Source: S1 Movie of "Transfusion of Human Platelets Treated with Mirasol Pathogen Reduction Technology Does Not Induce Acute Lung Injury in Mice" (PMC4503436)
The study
The authors treat stored human platelets with riboflavin plus ultraviolet light (Mirasol), transfuse them into immunodeficient NOD/SCID mice, and test for platelet activation, lung injury and platelet retention in the lung.

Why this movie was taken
It is the control example for the retention test, with untreated platelets; a companion movie shows treated ones. The platelets were stored for 5 days, labelled with CFSE (green), washed and transfused (10^9) through the jugular vein into an anaesthetised, ventilated mouse not primed with LPS. The living lung is filmed by two-photon microscopy (820 nm excitation). Blue is second harmonic signal from collagen, which helps show the alveolar structure. Single panel, one frame per second for 5 min (300 frames); no clock is printed, and the exact delay between injection and the first frame is not stated. Imaged volume 210 x 210 x 10 µm. Scale bar 50 µm.

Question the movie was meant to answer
How do transfused control platelets behave in the lung circulation over time, and do any stay in the imaged area?

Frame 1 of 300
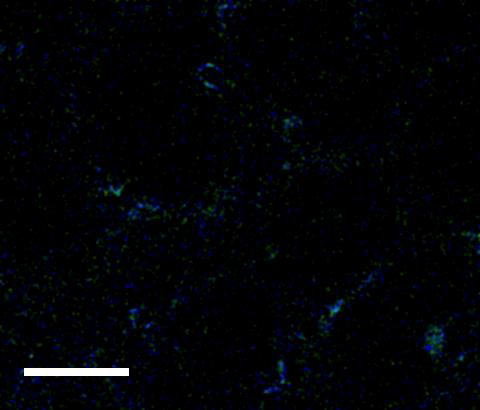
The lung is the first capillary bed that jugular-injected platelets meet: they pass through the right heart and pulmonary arteries into the dense capillary mesh wrapped around each alveolus, where blood and air are separated by a very thin wall. Resting platelets, 2-3 µm discs, normally slip through these narrow vessels within seconds. They linger if they activate and bind endothelium, leukocytes or each other, or if aggregates plug a vessel. Five days of storage can partly activate platelets, but this mouse had no LPS to inflame its endothelium, so the movie tests how untreated platelets behave at baseline: pass, pause or stay.

At this moment the imaged lung holds no clearly identifiable CFSE-labelled platelets. Collagen gives sparse second harmonic fragments along septa and perhaps small vessel walls, including a ring about 10 µm across, and the large dark areas between are probably mostly alveolar airspace, although unlabelled blood would also be dark. The weak CFSE-channel signal largely coincides with these structures, so it is more likely tissue autofluorescence than platelets. A rounded patch 10-15 µm across, far larger than one platelet, could be an autofluorescent macrophage or septal tissue. The platelet bolus has probably not yet arrived, though the injection time is unknown.

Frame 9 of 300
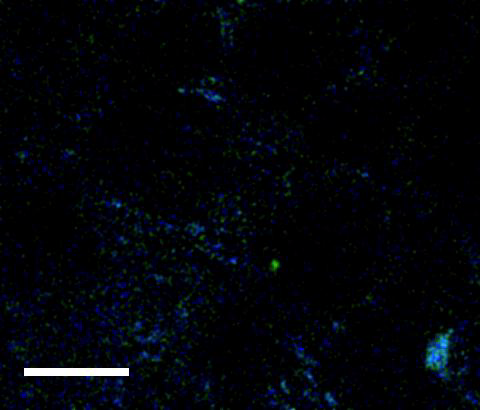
The lung may already hold one CFSE-labelled platelet or small platelet cluster, but there is still no sign of a bolus passing through. A compact spot about 5 µm across now stands out in the CFSE channel without matching collagen signal, unlike the septal fragments. It did not arrive during this interval: a faint signal was there from the start, so my earlier reading that the platelets had probably not arrived is less secure. The spot shifts about 5 µm together with the surrounding tissue, as expected of something held in a vessel or wall rather than carried by blood. An autofluorescent cell remains possible.

Its brightening in the last two seconds probably reflects lung movement through the focal plane, since the collagen ring flattens to an arc and the septal strand fades at the same time. The large rounded patch brightens in both channels, favouring collagen-containing tissue over a macrophage or platelet aggregate.

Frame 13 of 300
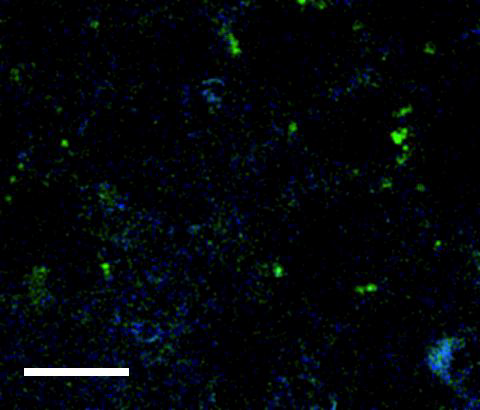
The platelet bolus is now reaching this part of the lung. Faint CFSE-labelled spots first appear two seconds before this frame, become brighter and more numerous a second later, and now number about twenty across the field. Collagen landmarks stay recognisable, so a focus shift alone cannot explain them. Most spots are 3-5 µm, fitting single blurred platelets or small groups, and many lie beside dark, probably alveolar, spaces, as expected for septal capillaries.

Most positions change from one second to the next, and two spots vanish in the last second, suggesting transit. One group stays and brightens over two frames, now spanning about 25 µm with a 9 µm clump. It could be an aggregate, platelets slowed at a narrow segment, or successive platelets sharing one vessel.

The earlier compact spot preceded this wave and now shows some collagen-channel signal, so I now favour autofluorescent tissue over a retained platelet.

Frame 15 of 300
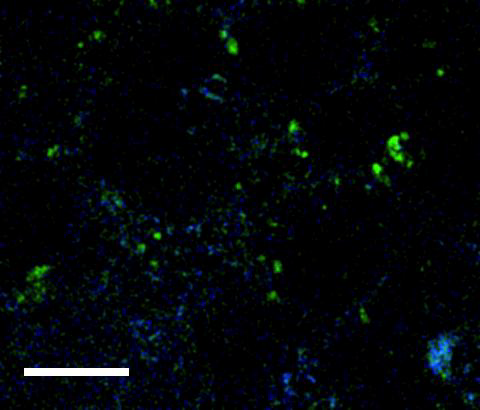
The platelet wave is still passing through the septal capillaries, but traffic is uneven: most platelets move through while a few sites hold signal. About twenty CFSE-labelled spots remain, many in new places. A spot near the collagen-rich septum is replaced within a second by three others nearby, and a bright mass about 12 µm across crosses the field margin in a single frame. That mass is too large for one platelet, so it is probably a loose cluster or a dense stream in a wider vessel, and its loss suggests it was not stuck there. Capillary flow is probably too fast to track individual platelets at one frame per second.

The group noted earlier has now persisted for several seconds but changes from separate clumps to a ring and then a C-shape. Platelets may be lining a small vessel or its branches, slowed or replaced rather than locked in a fixed aggregate. Two smaller signals, one beside collagen, also hold position, too briefly to call retention.

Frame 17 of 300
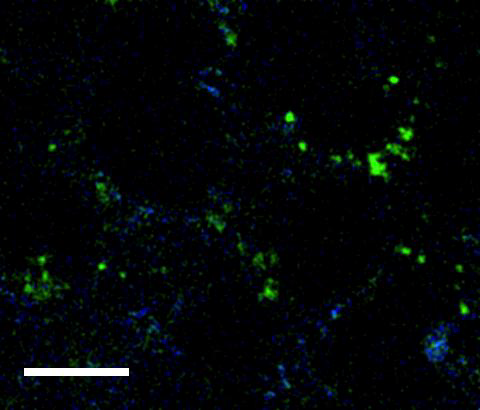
Platelets now trace the capillary mesh at the edge of an airspace, with some sites emptying as others fill. CFSE-labelled spots form a curved row around part of a dark area about 60 µm wide, which fits a single mouse alveolus with platelets in its septal capillaries.

Along this row, the C-shaped group breaks into dimmer pieces within one second, while a small spot about 13 µm away becomes a bright mass roughly 10 µm across and stays bright the next second. Platelets may have moved down a shared vessel and bunched at a junction or narrow segment, or new ones may have arrived there. This weakens the case for a fixed aggregate.

Two smaller spots on the same row and one beside collagen stay for all three frames, shifting about 4 µm with the tissue, so these platelets, or successive ones at the same sites, are pausing for at least two seconds. Elsewhere spots still vanish and appear within a second, so transit continues.

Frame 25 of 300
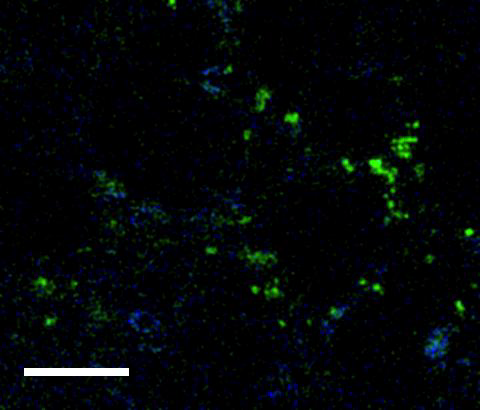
Some platelets are now moving slowly enough through the septal capillaries to follow, and a bunched group is loosening rather than consolidating. The bright mass at the airspace edge stays about 10-12 µm across for several seconds, then stretches. In the final second it thins into a string of small CFSE-labelled spots extending roughly 25 µm along the airspace edge, as if platelets were leaving single file down a branch. Breathing could tilt more of this vessel into focus, but the nearby spots change little, so a loose, reversible hold-up at a junction or narrow segment seems likelier than a firm aggregate.

Beside it, a spot advances along the same row by about 20 µm in five seconds, if it is one platelet or group. This is far slower than normal capillary flow and qualifies my view that none could be tracked.

The group beside collagen has held its site for twelve seconds, since the wave arrived, and two dimmer clusters across the airspace also persist. These platelets are pausing or being replaced, although one of the dim clusters overlaps the spot that gave signal before the wave. Many labelled spots remain, so the wave has not cleared.

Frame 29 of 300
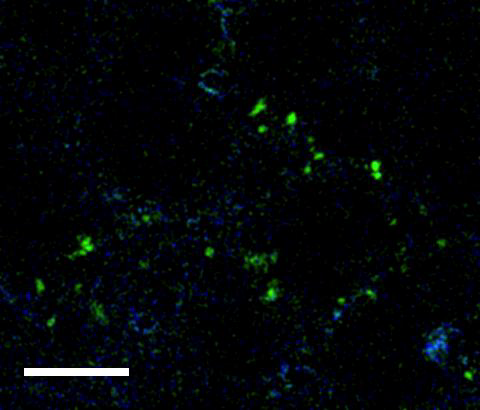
The hold-up at the airspace edge is clearing as most of its platelets move on, which supports a loose, reversible jam over a firm aggregate. At first the CFSE-labelled platelets form two bright groups and a trailing string. Two seconds later they outline a loop about 20 µm across with a dark centre, probably flowing around a mesh of the capillary net or lining a small vessel. The far side of the loop empties within the next second, and only a touching pair of spots, each about 5 µm, remains at the near side. Neighbouring spots and collagen stay visible, so a focus shift alone is unlikely.

A few sites still hold signal: the group beside collagen for about 16 seconds, and the two dimmer clusters across the airspace. These platelets may be weakly adherent or slowed at narrow segments, though replacement is possible.

Platelets are still arriving: new spots fill the row between the collagen-side group and the pair, and a cluster brightens in a distant septum over two seconds.

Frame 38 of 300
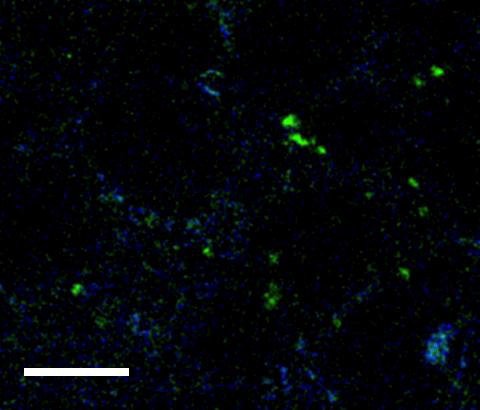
The wave is thinning, and the jam site at the airspace edge has now emptied. That site first refilled: the touching pair lengthened into a chain and then a mass about 10 µm across, before vanishing from its place within two seconds. My report that it was clearing was therefore premature, but this repeated filling and release argues further against a firm aggregate. Only small CFSE-labelled spots lie farther along the edge afterwards, so the platelets probably dispersed or left the imaged depth.

Nearer the collagen ring, one platelet group holds its site throughout these nine seconds, as it has since the wave arrived 25 seconds ago. Its neighbour disappears in the same second as an elongated group appears on its other side. If this is the same group, it slipped about 15 µm past the held one in that second, perhaps in a parallel capillary segment, then crept a few micrometres farther.

Across the airspace, the nearer dim cluster clears to leave only the compact spot that gave signal before the wave, which makes tissue likelier there than held platelets. The other cluster persists faintly. Fewer labelled spots remain overall with collagen landmarks still visible, so outflow probably now exceeds arrival, although new spots still appear in a distant septum.

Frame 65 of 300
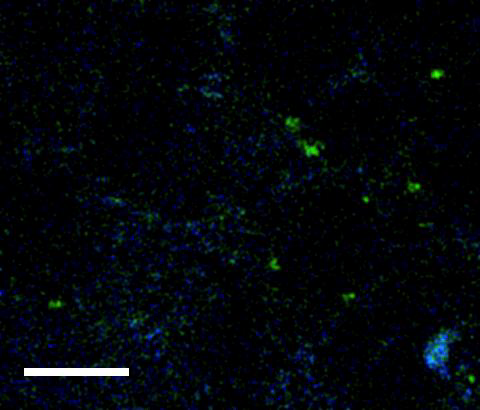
The wave has given way to a small residue of stalled platelets with only occasional new traffic, so pausing now lasts tens of seconds at several sites. Near the collagen ring, the held group stays for all 27 seconds, dimming at the end. Its once-mobile neighbour has nearly stopped: it creeps only about 5 µm away while changing outline, suggesting loosely joined or weakly tethered platelets.

Four other small CFSE-labelled spots also look held: one in the distant septum, two at the edge of the neighbouring airspace, and one that settles about 10 µm from its starting point, if it is the same platelet. Narrow segments or weak adhesion could hold them, but replacement between frames remains possible. The compact spot across the airspace is also steady, but it preceded the wave and shifts with the tissue, so I do not count it as stalled platelets.

Transit continues alongside. A short train of spots crosses the airspace edge near 61 seconds and is gone four seconds later. The dim cluster beside the pre-wave spot disappears, returns and disappears again, so it is refilling or moving with breathing, and I would not call it retained.

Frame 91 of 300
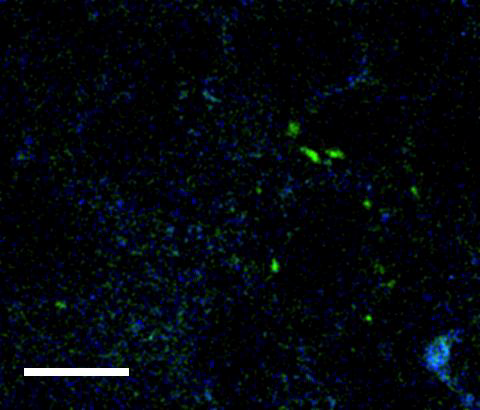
The lung now carries little new platelet traffic, and a small residue sits at fixed sites. The upper group near the collagen ring has held for nearly 80 seconds, though more dimly than at first. Three small CFSE-labelled spots, two beside the neighbouring airspace and one far from it, also recur at the same sites throughout. Such stability makes weak adhesion or lodging in narrow segments likelier than constant replacement. The compact pre-wave spot is just as stable, but it now brightens together with nearby collagen-rich tissue as the lung drifts through the imaged depth, and it often carries collagen-channel signal. That favours an autofluorescent cell or septal tissue.

The residue still loosens. The lower group changes outline repeatedly, extends a small tail, and by the last frame is a thinner strand with a second elongated piece about 12 µm away. Platelets have probably peeled off along the capillary, though the piece could be a new arrival.

Other stalls end: one spot beyond the airspace shifts about 17 µm in four seconds, if it is the same platelet, then disappears, and another leaves by 78 seconds. A large bright mass seen only once at the field margin shows that occasional clusters still pass.

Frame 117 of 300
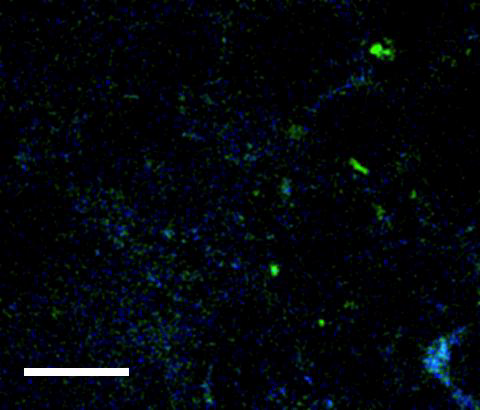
The residue is still being shed slowly, by creeping and sudden release rather than steady washout. The piece that left the lower group near the collagen ring moves on about 8 µm in one second and breaks into small spots, so these platelets did peel off. The remaining group is compact again four seconds in, creeps roughly 8 µm along its row in about 13 seconds, then halts for some ten. In the last two seconds it lets go and moves about 16 µm, ending as a thin strand about 9 µm long. Its platelets have probably stretched to squeeze through a capillary segment, which argues for loose lodging.

The upper group keeps its site, now for over 100 seconds, but has dimmed further, through platelet loss or focus. A small spot beside the neighbouring airspace, held for almost 80 seconds, lengthens, splits in two and is gone in the current frame, with only dim signal 7 µm away. Another on the same edge still holds. The pre-wave spot stays put and repeatedly carries collagen-channel signal, as tissue would.

Arrivals have not ended: a lobed CFSE-labelled cluster about 12 µm across now sits beyond the collagen strand, too recent to call retained.

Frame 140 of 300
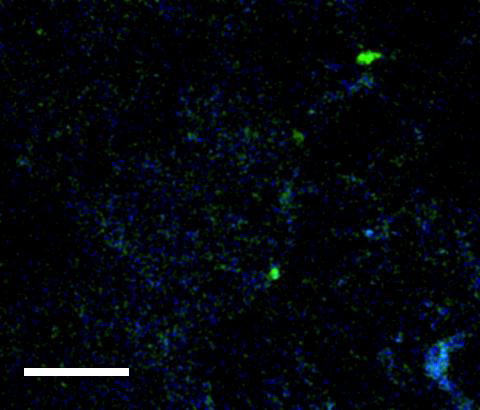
By about two minutes, nearly all platelets have left this part of the lung, and what remains mostly creeps or clings weakly. The thin strand is gone within one second and does not reappear. Its stretched platelets therefore probably slipped on through the capillary, though they may have left the imaged depth. The last held spot at the edge of the neighbouring airspace leaves within about three seconds, after some 80 seconds there, while the one far from it fades slowly in place.

The newer cluster beyond the collagen strand stays all 23 seconds, switching between a compact form about 7 µm long and an elongated one of 10-12 µm while creeping roughly 6 µm. The nearby collagen does not follow it. It is probably a loose group rolling or squeezing along a narrow segment rather than a fixed plug.

The upper group persists at a site held for about 127 seconds, the longest stay of any platelets from the wave. It has dimmed to well under half its early brightness and shifts only with the tissue, so it is losing platelets or drifting toward the edge of the imaged depth. The pre-wave spot is still steadier, but its collagen-channel signal and its presence before the wave keep autofluorescent tissue the better reading. A large mass seen for one second near the far margin, and brief single spots, show that a trickle of arrivals continues.

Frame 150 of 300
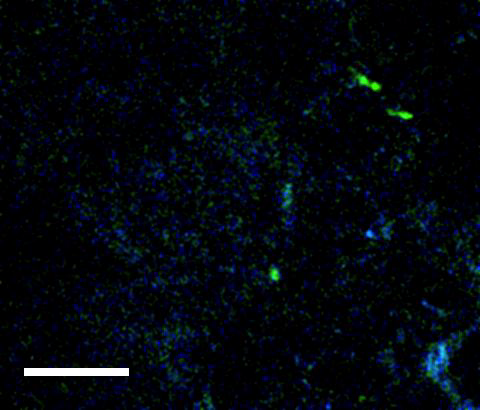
The lung now lets go of the last two groups near the collagen ring and strand, one quietly and one abruptly. The long-held upper group is gone within a second at the start of this interval and does not return, ending a stay of about 127 seconds. Platelets that had dimmed in place for so long and then left together suggest weak adhesion or lodging rather than permanent arrest, although they could have drifted out of the imaged depth.

The loose cluster beyond the collagen strand is also released and pulled apart. For eight seconds it moves only about 7 µm and separates into two touching lobes, as if its platelets were shifting against each other at a junction. Then, within one second, its site empties and two CFSE-labelled strands, each about 12-15 µm long, lie roughly 11 and 32 µm away along the airspace edge. Tissue landmarks hardly move. The platelets probably squeezed into a capillary branch and stretched with flow, although the farther strand could be a new arrival and motion during the scan could lengthen both. Release this abrupt fits weak adhesion or lodging better than a firm aggregate.

The brightest signal left in place is the compact pre-wave spot across the airspace. It is more likely tissue than retained platelets, so no clear long-held platelet group remains here.

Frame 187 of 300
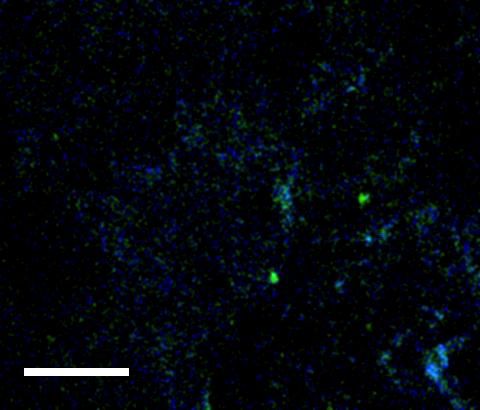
The lung has now cleared nearly all labelled platelets from this area, and one new group has just stopped in it. The two stretched strands are gone after a single second, with no trace along the airspace edge, so these platelets were in fast transit once released, although they could have left the imaged depth. For the next half minute only faint spots appear, each for about a second.

A new CFSE-labelled spot, about 5 µm across, then appears over the neighbouring dark area and has kept its place for the last five seconds. It is probably one or a few late platelets caught in a capillary of the alveolar wall. It lies about 6 µm from where an earlier held spot would now be after tissue drift, so it may share a narrow stretch of the same capillary net.

The compact pre-wave spot across the airspace stays bright and steady. It gathers no visible labelled partners and moves only with the tissue, and its collagen-channel signal is several times stronger, relative to CFSE, than that of platelets held during the wave. It is probably an autofluorescent cell or septal tissue, though an early platelet lodged on collagen is not excluded.

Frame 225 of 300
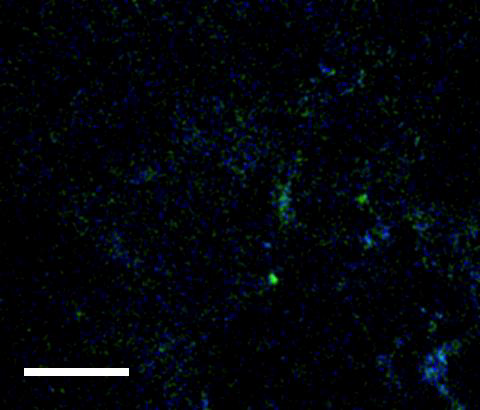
The lung now has one convincing retained site. The late CFSE-labelled spot keeps its place for all 38 seconds, within about 2 µm, for a stay of some 43 seconds, so these platelets have stopped instead of passing through. They change while held: for the first 13 seconds or so the spot is often irregular and up to about 7 µm across, and afterwards it becomes clearly dimmer. Platelets may be shifting against each other and partly peeling away, or drifting toward the edge of the imaged depth. General bleaching is unlikely to be the whole cause, because the collagen-side tissue and the pre-wave spot dim much less.

The pre-wave spot across the airspace is unchanged in place and still gathers no visible labelled partners. Because it preceded the platelets, its persistence says little about retention.

Traffic is very sparse. A pair of labelled spots about 8 seconds in, near the collagen strand, is there for one second only, as expected of platelets in transit. Retention in untreated platelets thus remains possible but rare here.

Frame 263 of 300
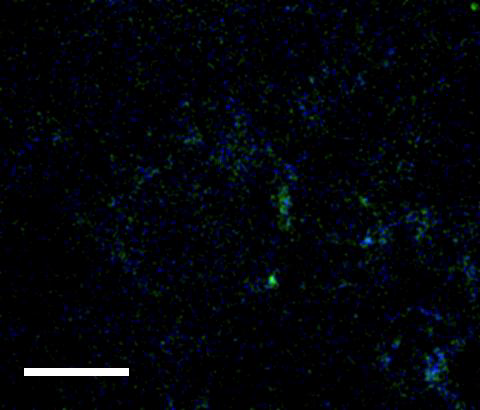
The lung still holds the one late platelet group, which fades where it sits. The CFSE-labelled spot stays within about 2 µm but weakens from a compact signal to faint specks over 38 seconds, after some 80 seconds in place. It neither moves off nor sends out a strand as the loose groups did. Its platelets have probably peeled off one by one or slipped toward the edge of the imaged depth. Nearby collagen stays visible and the pre-wave spot dims much less, so uniform bleaching is unlikely, but a collagen-rich patch farther off is fading, so the tissue may be tilting slowly out of the imaged volume.

The pre-wave spot keeps its site and gathers no visible labelled partners. It remains more likely tissue than retained platelets.

A small spot about 4 µm across has lingered for about six seconds at the far field margin, moving inward by only a few micrometres. It is probably a late platelet pausing, too recent to call retained. Traffic otherwise remains very sparse, so lasting retention is still rare.

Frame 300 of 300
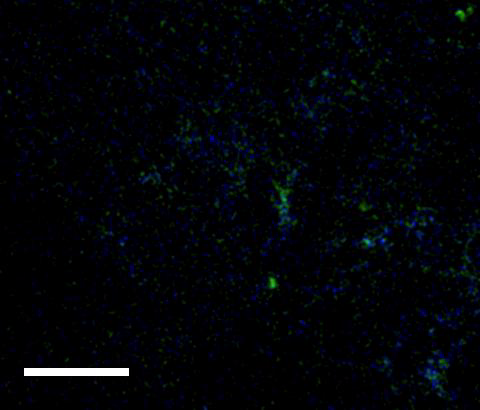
The lung ends the movie with nearly all labelled platelets passed on and only one weakening group that arrived after the wave. That late CFSE-labelled spot has stayed in place for almost two minutes. It regains a compact signal partway through this interval before weakening again, so steady peeling off is less likely than held platelets drifting in and out of the imaged depth, perhaps with some loss.

The brighter compact spot across the airspace also keeps its site, as it has throughout, dimmer in the final frame. It gathers no visible labelled partners. Since it gave signal before the platelets came and carries more collagen-channel signal than they do, I would not score it as retention without a platelet-specific stain.

The late spot at the far margin does not stay: it moves on about 10 µm as an elongated form in two seconds and is then gone, another pause followed by release. A lobed cluster about 9 µm across appears nearby only in the last frame, so occasional platelets still pass five minutes on. In this field, untreated platelets mostly transit or pause, and lasting retention is rare.

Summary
The lung filters all venous blood through narrow capillaries around its alveoli, so jugular-injected platelets meet it first. CFSE-labelled platelets arrive as a wave about 11-13 s into the movie, and around 20-30 spots or clusters outline the airspaces by 17 s. Most move between frames. Some bunch at the airspace edge, and that jam fills, empties and refills before clearing by 38 s. By 65 s fewer than ten labelled sites remain. These creep, change shape and leave, often within a second: two small spots at the neighbouring airspace after about 80 s each, and the longest-held group, near the collagen ring, after about 127 s (13-140 s). A late cluster releases as two strands at 150 s that are gone a second later. One more group stops at 182 s and stays, fading, to the end. No visible aggregate grows.

A second steady signal lasts the whole movie but is probably not retained platelets. It is already there, faintly, in the first seconds before the wave, moves and brightens with the tissue, and has at least four times more collagen-channel signal relative to CFSE than most platelets held during the wave.

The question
Control platelets mostly pass through within seconds, some pause for one to two minutes, and very few stay. Only one site that was empty at the start holds platelets at 300 s, and it is weakening; the pre-wave site could add an early platelet but is more likely an autofluorescent cell or septal tissue. In earlier work, UVB-treated human platelets likewise did not accumulate in lungs of SCID mice not primed with LPS, whereas in primed mice the host's own platelets mediated the attachment (PMC3446987).

The movie answers the question clearly for rapid clearance but only partly for retention. It covers one thin volume in one mouse, leaves vessels unlabelled, and drifts slowly in depth. The companion movie of treated platelets has at least three sites, empty at its start, that hold signal for most or all of its last 100 s. One field each cannot establish a treatment difference.

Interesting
1. Platelets repeatedly jam and release at one airspace edge (16-38 s). A capillary junction, a slow leukocyte or breathing-driven flow could gate them. I am fairly sure of the refilling but not of its cause. Label plasma and neutrophils, and record airway pressure.

2. Long stalls end abruptly. The group near the collagen ring sits for 127 s and is gone in one second, and the late cluster creeps for half a minute, forms two lobes, then splits into strands 12-15 µm long. Weak adhesion that fails all at once, or a wedge that clears when a capillary widens, could both explain this; motion during scanning may lengthen the strands, and drift out of depth could mimic the first loss. Use faster scanning in thicker volumes with an endothelial label, and block platelet adhesion receptors.

3. The steadiest signal precedes the platelets. It would be scored as retention if only late frames were counted, so tissue can mimic the very thing being measured. I am fairly confident that it is one site throughout, because it can be followed from second to second with the tissue, and less sure what it is. Record before injection, use a spectrally distinct platelet label, and stain the same site for human CD41.

